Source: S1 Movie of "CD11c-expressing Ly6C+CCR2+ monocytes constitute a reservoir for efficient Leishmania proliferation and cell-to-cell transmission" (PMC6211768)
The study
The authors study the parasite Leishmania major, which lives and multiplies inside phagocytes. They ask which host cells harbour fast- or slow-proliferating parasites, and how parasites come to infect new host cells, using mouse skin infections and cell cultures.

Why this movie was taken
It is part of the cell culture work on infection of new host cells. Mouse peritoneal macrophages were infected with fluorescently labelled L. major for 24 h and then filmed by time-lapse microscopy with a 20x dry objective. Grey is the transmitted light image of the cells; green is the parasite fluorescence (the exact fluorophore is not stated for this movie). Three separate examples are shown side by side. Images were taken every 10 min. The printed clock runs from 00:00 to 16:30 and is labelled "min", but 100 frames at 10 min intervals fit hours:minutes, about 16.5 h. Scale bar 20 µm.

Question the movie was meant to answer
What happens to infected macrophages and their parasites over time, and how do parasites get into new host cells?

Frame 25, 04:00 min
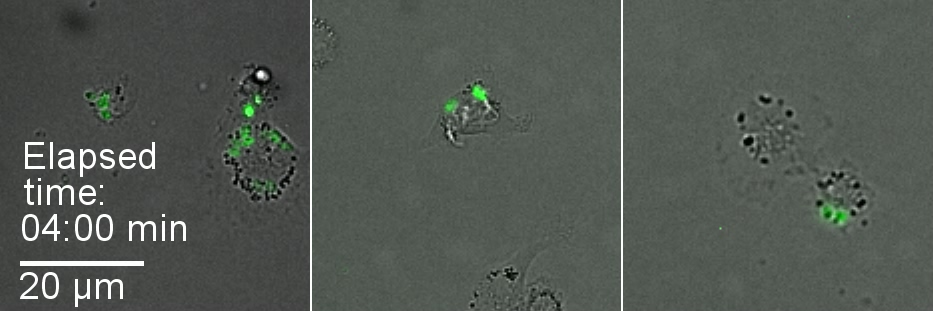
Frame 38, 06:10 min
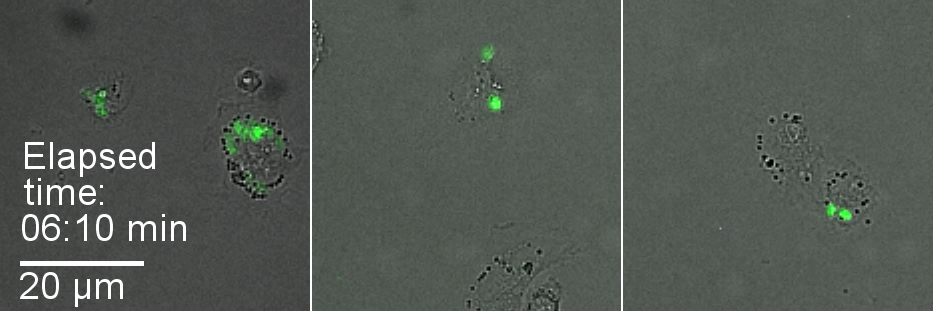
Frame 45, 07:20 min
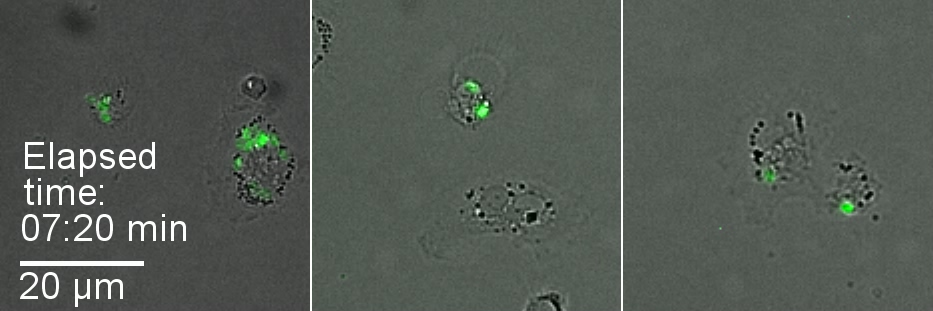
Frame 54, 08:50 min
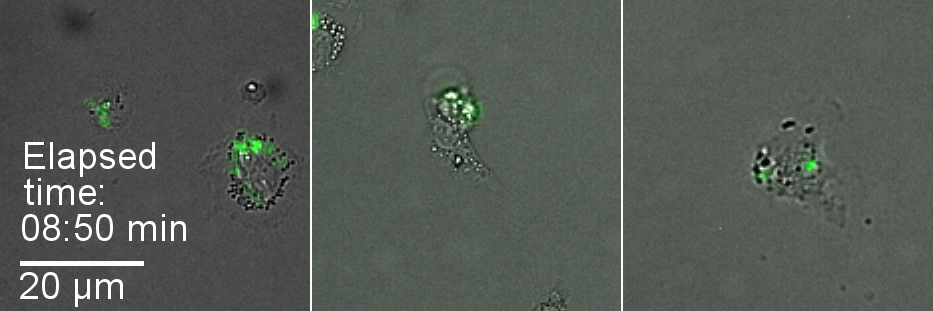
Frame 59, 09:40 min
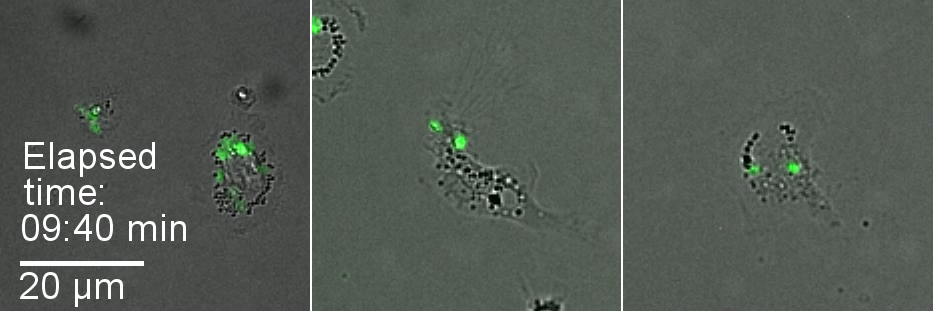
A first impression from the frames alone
The future eater leaves its long-held place before its target visibly dies. Seen: for about six hours this macrophage stays near the other cells at the field edge. It is clearly displaced toward the infected host by 06:30, while that host is vacuolated but has not yet rounded up (06:40) or ballooned (07:00). It then keeps approaching and makes contact by 08:50. Established: stressed and dying cells can release nucleotides and lipids that attract phagocytes. Inference: the infected host may emit a find-me signal during vacuolation, so recruitment would precede death. The timing lead is only one or two frames, so a chance start to migration is possible.

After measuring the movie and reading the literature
Macrophage moves before its neighbour dies, aim uncertain
In one filmed case, a parasite-free macrophage starts moving before the infected cell it later eats rounds up and blebs, but it then stalls for about an hour before closing in, so the film cannot show that a dying cell called it.

Only 1 of 3 examples in this movie can speak to the claim, and the deciding tests (a death dye, find-me inhibitors, many eaters beside doomed and surviving hosts) cannot be run on it. What follows is therefore about one cell.

In the second example a macrophage without parasites sits beside another cell at the lower edge, while an infected macrophage above it becomes vacuolated, rounds up, blebs and is later taken up. The reader saw the future eater set off before its target looked dead. That order is real. For five hours the eater's inclusion steps 0.84 um per frame and ends 3.2 um from its start. By 06:30 its centre has come from 30.8 to 24.9 um of the host, which is still spread; the host is round at 06:40 and blebbing at 06:50.

Two parts need changing. The eater becomes restless from about 05:10, with a sideways excursion along the field edge that brings no lasting approach. Large clear vacuoles become obvious in the host at about 05:20, a suggestive coincidence. And the eater does not keep approaching: from 06:40 to 07:40, while the host is visibly dying, net closing is -0.1 um. A separate run then closes 9.6 um in 30 min.

Was the early move guided? Its first two steps are 29 and 20 degrees off the host; the next two are over 60 degrees off, and part of the closing at 06:40 is the host shifting as it rounds. Against a chance start, a random walk gets as close by 06:40 in only 2-8% of runs and reaches contact in 2-15%, and the eater is slower on average after the meal (mean 2.4 versus 3.5 um per step), although it still shows bursts. But the authors chose the field because transfer happened, so such coincidences are expected among chosen examples. Examples 1 and 3 start with the cells close, and the intravital movie has no death marker.

Fig 6A shows this event with a clock 60 min behind the movie. Its panels bracket the departure but omit the frames that give the order; the paper times blebbing, transfer and phagocytosis, not approach. S1 Text and S4-S5 Figs add nothing on it. Find-me signals from apoptotic cells and uptake of dead infected macrophages are known.

Seen: departure before rounding, then a stall, then capture. Untested: any signal from the host.

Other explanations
1. Early find-me signal from the vacuolating, doomed host (about 25%). For: motility rise and large vacuoles both appear at about 05:10-05:30; first two directed steps point at the host; chance arrival is low (2-15%); find-me signals are established for apoptotic cells. Against: first hour of movement is unaimed; approach stalls when release should rise; no dye or inhibitor; n = 1.
2. Attraction mainly after death, earlier departure unrelated (about 20%). For: contact run starts about an hour after blebbing; in example 1 the neighbour reaches across within 20-40 min of rounding/blebbing. Against: about 9 um of closing by the eater was done by 06:40.
3. Release from, or pushing by, the adjoining cell at the field edge, or a shared disturbance (about 4%). For: the two cells abut until about frame 39. Against: sharpness changes are uncorrelated between panels; no disturbance seen.
4. Focus, stage or segmentation artefact (about 1%): displacement is too large and is visible by eye.

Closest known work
Nearest: PMC6211768 (source, opened), same event and death-then-transfer sequence; left over is only the eater's pre-rounding movement, in one cell. PMC8213124 (opened in passages): apoptotic blebs attract phagocytes, and it reviews nucleotide, lipid and CX3CL1 find-me signals; same proposed mechanism, but thymus blebs, not a living infected cell. PMC4626090 (opened in passages): suggests healthy macrophages ingest L. amazonensis-infected apoptotic macrophages and cites Real 2014 for transfer when the donor shows signs of imminent apoptosis; no tracking in the passages read. PMC5319838 (opened in passages): live imaging of macrophages picking up dead M. tuberculosis-infected macrophages, dead cells described as bait; after death, not before. Real 2014 (PMC4353215) and Elliott 2009 (PMC2851546) could not be opened.

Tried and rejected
Onset of motility as proof of guidance (first hour is sideways). Continuous approach to contact (plateau 06:40-07:50). 'The eater moves as fast later': measured and not upheld on average, though bursts occur; some late steps, notably 9.8 um at frames 87-88, are inflated by the outline merging with the bystander or including parasite remnants. Cross-panel sharpness link (-0.04 to 0.09, uninformative). Tracking the neighbour's top edge (confounded by the eater until frame 39). Gap after frame 50 (outlines merge). The first tracking script stopped after frame 53 on an empty mask; frames 1-53 were usable.

